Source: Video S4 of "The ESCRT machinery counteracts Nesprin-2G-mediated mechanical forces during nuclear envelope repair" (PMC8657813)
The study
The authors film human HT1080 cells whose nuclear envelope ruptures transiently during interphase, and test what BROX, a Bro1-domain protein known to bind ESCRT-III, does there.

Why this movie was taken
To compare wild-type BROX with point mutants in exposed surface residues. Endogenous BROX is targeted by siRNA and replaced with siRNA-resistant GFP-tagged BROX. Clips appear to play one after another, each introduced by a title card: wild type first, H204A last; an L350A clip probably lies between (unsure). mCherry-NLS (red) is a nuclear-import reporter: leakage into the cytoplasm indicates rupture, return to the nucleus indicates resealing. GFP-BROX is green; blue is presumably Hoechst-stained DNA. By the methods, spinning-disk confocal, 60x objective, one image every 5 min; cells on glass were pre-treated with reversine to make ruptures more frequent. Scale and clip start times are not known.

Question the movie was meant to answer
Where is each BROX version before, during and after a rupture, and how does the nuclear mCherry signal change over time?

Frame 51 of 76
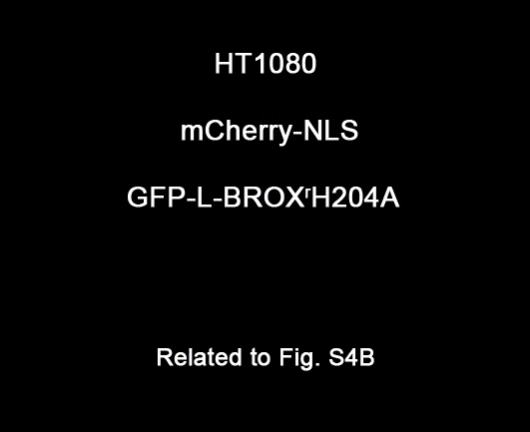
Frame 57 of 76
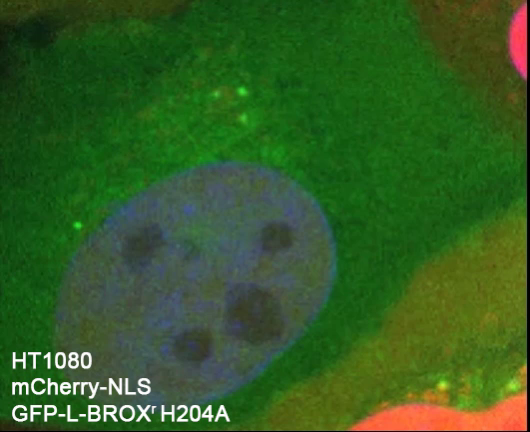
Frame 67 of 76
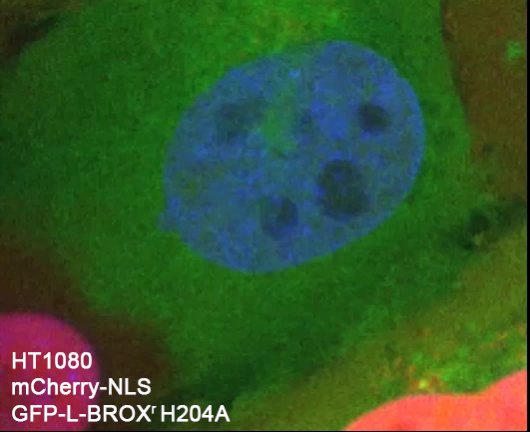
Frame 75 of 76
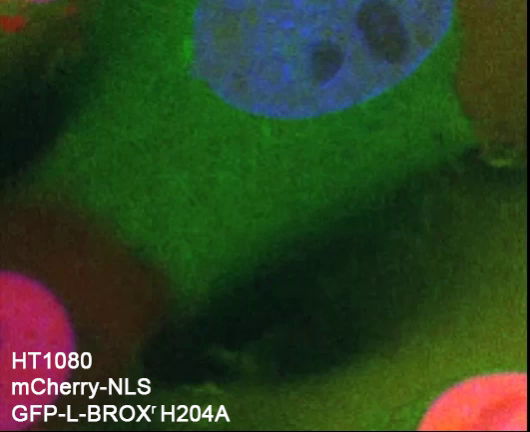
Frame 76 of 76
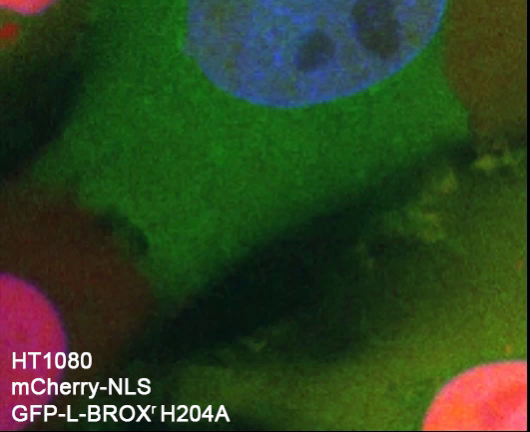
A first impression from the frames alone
A GFP-BROX-rich patch inside the nuclear outline travels with the nucleus and becomes clearer after rupture. Frames: a hazy GFP patch is faint at 57-58, clearer at 61-65, elongated toward the juxtanuclear region at 67, and still visible at 69-71. It keeps its place among the nucleoli while the nucleus moves several micrometres, so it is attached to the nucleus. The notes did not describe it. Known: nuclei can have cytoplasm-filled envelope invaginations, often near the centrosome. Inference: it is probably an invagination or groove filled with GFP-rich cytoplasm that deepens after the nucleus loses its contents. Less likely, it is a second, internal site of BROX/ESCRT-III assembly away from the rim. Refilling starts while it is clear, so an internal envelope site could matter for the slow recovery.

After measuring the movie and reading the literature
A nucleus dents inward as its envelope bursts
In one human cancer cell, the frame in which the nuclear envelope bursts is also the first in which a spot inside the nuclear outline clearly loses DNA stain and gains cytoplasm-like signal, as if cytoplasm were pushing into the nucleus there.

When a nuclear envelope tears, the nucleus loses soluble contents and may lose some of the pressure that keeps it round. In the H204A clip, a hazy GFP-BROX patch sits between the nucleoli, towards the juxtanuclear puncta. The first reader was right that it is real and travels with the nucleus. There is no z-stack or envelope marker and only one such cell, so an envelope lining and a causal role of rupture remain untested.

The other channels suggest what it is. Before rupture the patch is faint: in a fixed region GFP is 5-10% above nucleoplasm while Hoechst and mCherry-NLS are nearly normal. At frame 60 mCherry-NLS leaks, its nuclear/cytoplasmic ratio falling from 2.7 to about 0.97. In the same 5-min step Hoechst in the region falls from 0.99 to 0.80 of nucleoplasm, reaching 0.68 at frame 62, and GFP rises to 1.16. The Hoechst-poor area goes from 0-19 pixels to 562, then about 1,500, is nearly gone at 68, and returns smaller at 69-71. As the nucleus refills, this area holds less mCherry-NLS than nucleoplasm (0.72-0.88, frames 64-71), as cytoplasm would. A dent or invagination filled with cytoplasm is the best account.

Several results count against the fuller story. GFP in the patch is higher than simple mixing predicts (1.17 against about 1.08 at frame 62), so added haze, or less likely some BROX enrichment, is not ruled out. GFP was already rising at frame 59. Nuclear area falls 12% over frames 60-64 but stays low to 68 while the Hoechst-poor area vanishes. A focus shift or sinking nuclear roof could reveal an existing dent; nucleolar areas and neighbouring texture show no clear step at frame 60, but Hoechst edges do sharpen.

The patch appears in 1 of 4 on-glass ruptures looked at. In the wild-type cell of the same movie, rupture brings a 12% area loss and a concavity facing the juxtanuclear region, which shrinks by frames 23-24 and partly returns at 25-26. Two ruptures in mmc3 show neither. It is neither general nor evidently mutant-specific.

The source paper publishes this cell in Fig. S4B, where the patch is visible but unmentioned in the passages read. It reports invaginations when BROX is missing, not their change across a rupture. Deep nuclear invaginations are known (PMC9376816). What remains new is the timing and place, in one cell. Any link to slow recovery is untested.

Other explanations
1. Focus or z-drift into a pre-existing dent, or a sinking nuclear roof: 30%, overlapping with the cytoplasm explanation. For: single plane; Hoechst edge sharpness rises 9.1 to 10.7 at 59-60 and to 12.6 by 62; weak patch before rupture. Against: nucleolar areas and neighbour-cell texture (0.0205 to 0.0217) show no clear step at 60, and the change lasts several frames.
2. Internal BROX/ESCRT-III assembly: about 8%. For: GFP rises at rupture and exceeds the simple mixing estimate. Against: hazy, not clearly above juxtanuclear cytoplasm, unlike the bright signal on the herniation at frame 60, and it does not explain the Hoechst and mCherry deficits. No CHMP4B marker, so not excluded.
3. Chromatin-poor nucleoplasmic body or nucleolar change: about 8%. For: a small fifth nucleolus lies beside the patch and may lower local mCherry. Against: nucleoli exclude GFP, the patch does not; mCherry follows cytoplasm during refilling.
4. Compression or colour-subsampling artefact: under 3%. Against: many frames, follows the nucleus, anticorrelation absent elsewhere in it, visible in published Fig. S4B stills.

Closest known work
PMC9376816 (opened by passages), nearest outside paper: nuclei form deep invaginations around microposts under lamin A/C surface tension, mostly without rupture, and kidney-bean shapes under rapid microneedle indentation. Same: deep inward deformation. Differs: here no external object, and it coincides with rupture.
PMC8657813 (source, opened by passages and figures): steady-state tubules and invaginations on BROX loss; no time course across a rupture found.
PMC6351838, PMC5547041, PMC13650492 (search openings only): cytoplasm-filled invaginations, nucleoplasmic reticulum in interphase, nuclear wrinkles; not tied to rupture in the openings.
What is left as new is only the timing and place, in one cell: a Hoechst-poor, cytoplasm-like patch on the juxtanuclear side appearing in the rupture frame. Six searches of openly licensed titles and abstracts found no report of it; coverage is limited.

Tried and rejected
A strictly fixed patch: its peak drifts among nucleoli. Peak-picked GFP alone: biased, so a fixed region with random-disc null was used; after 65 that region no longer follows the patch (GFP 0.93-0.97 at 70-72). Pre-rupture nuclear areas in the H204A clip: mask cut by the caption before frame 60, so no pre-rupture area baseline. C408S areas at 101-103: neighbour merged with the nucleus. WT recovery is incomplete: concavity is 127 and 98 px at 23-24 but 189 and 179 px at 25-26. Frames 57-76 are not duplicates. Scale not used: no bar in this clip. Channel values are display intensities without background subtraction. Source figures were opened before the decisive Hoechst/mCherry measurement, against the requested order; they did not define the regions measured.

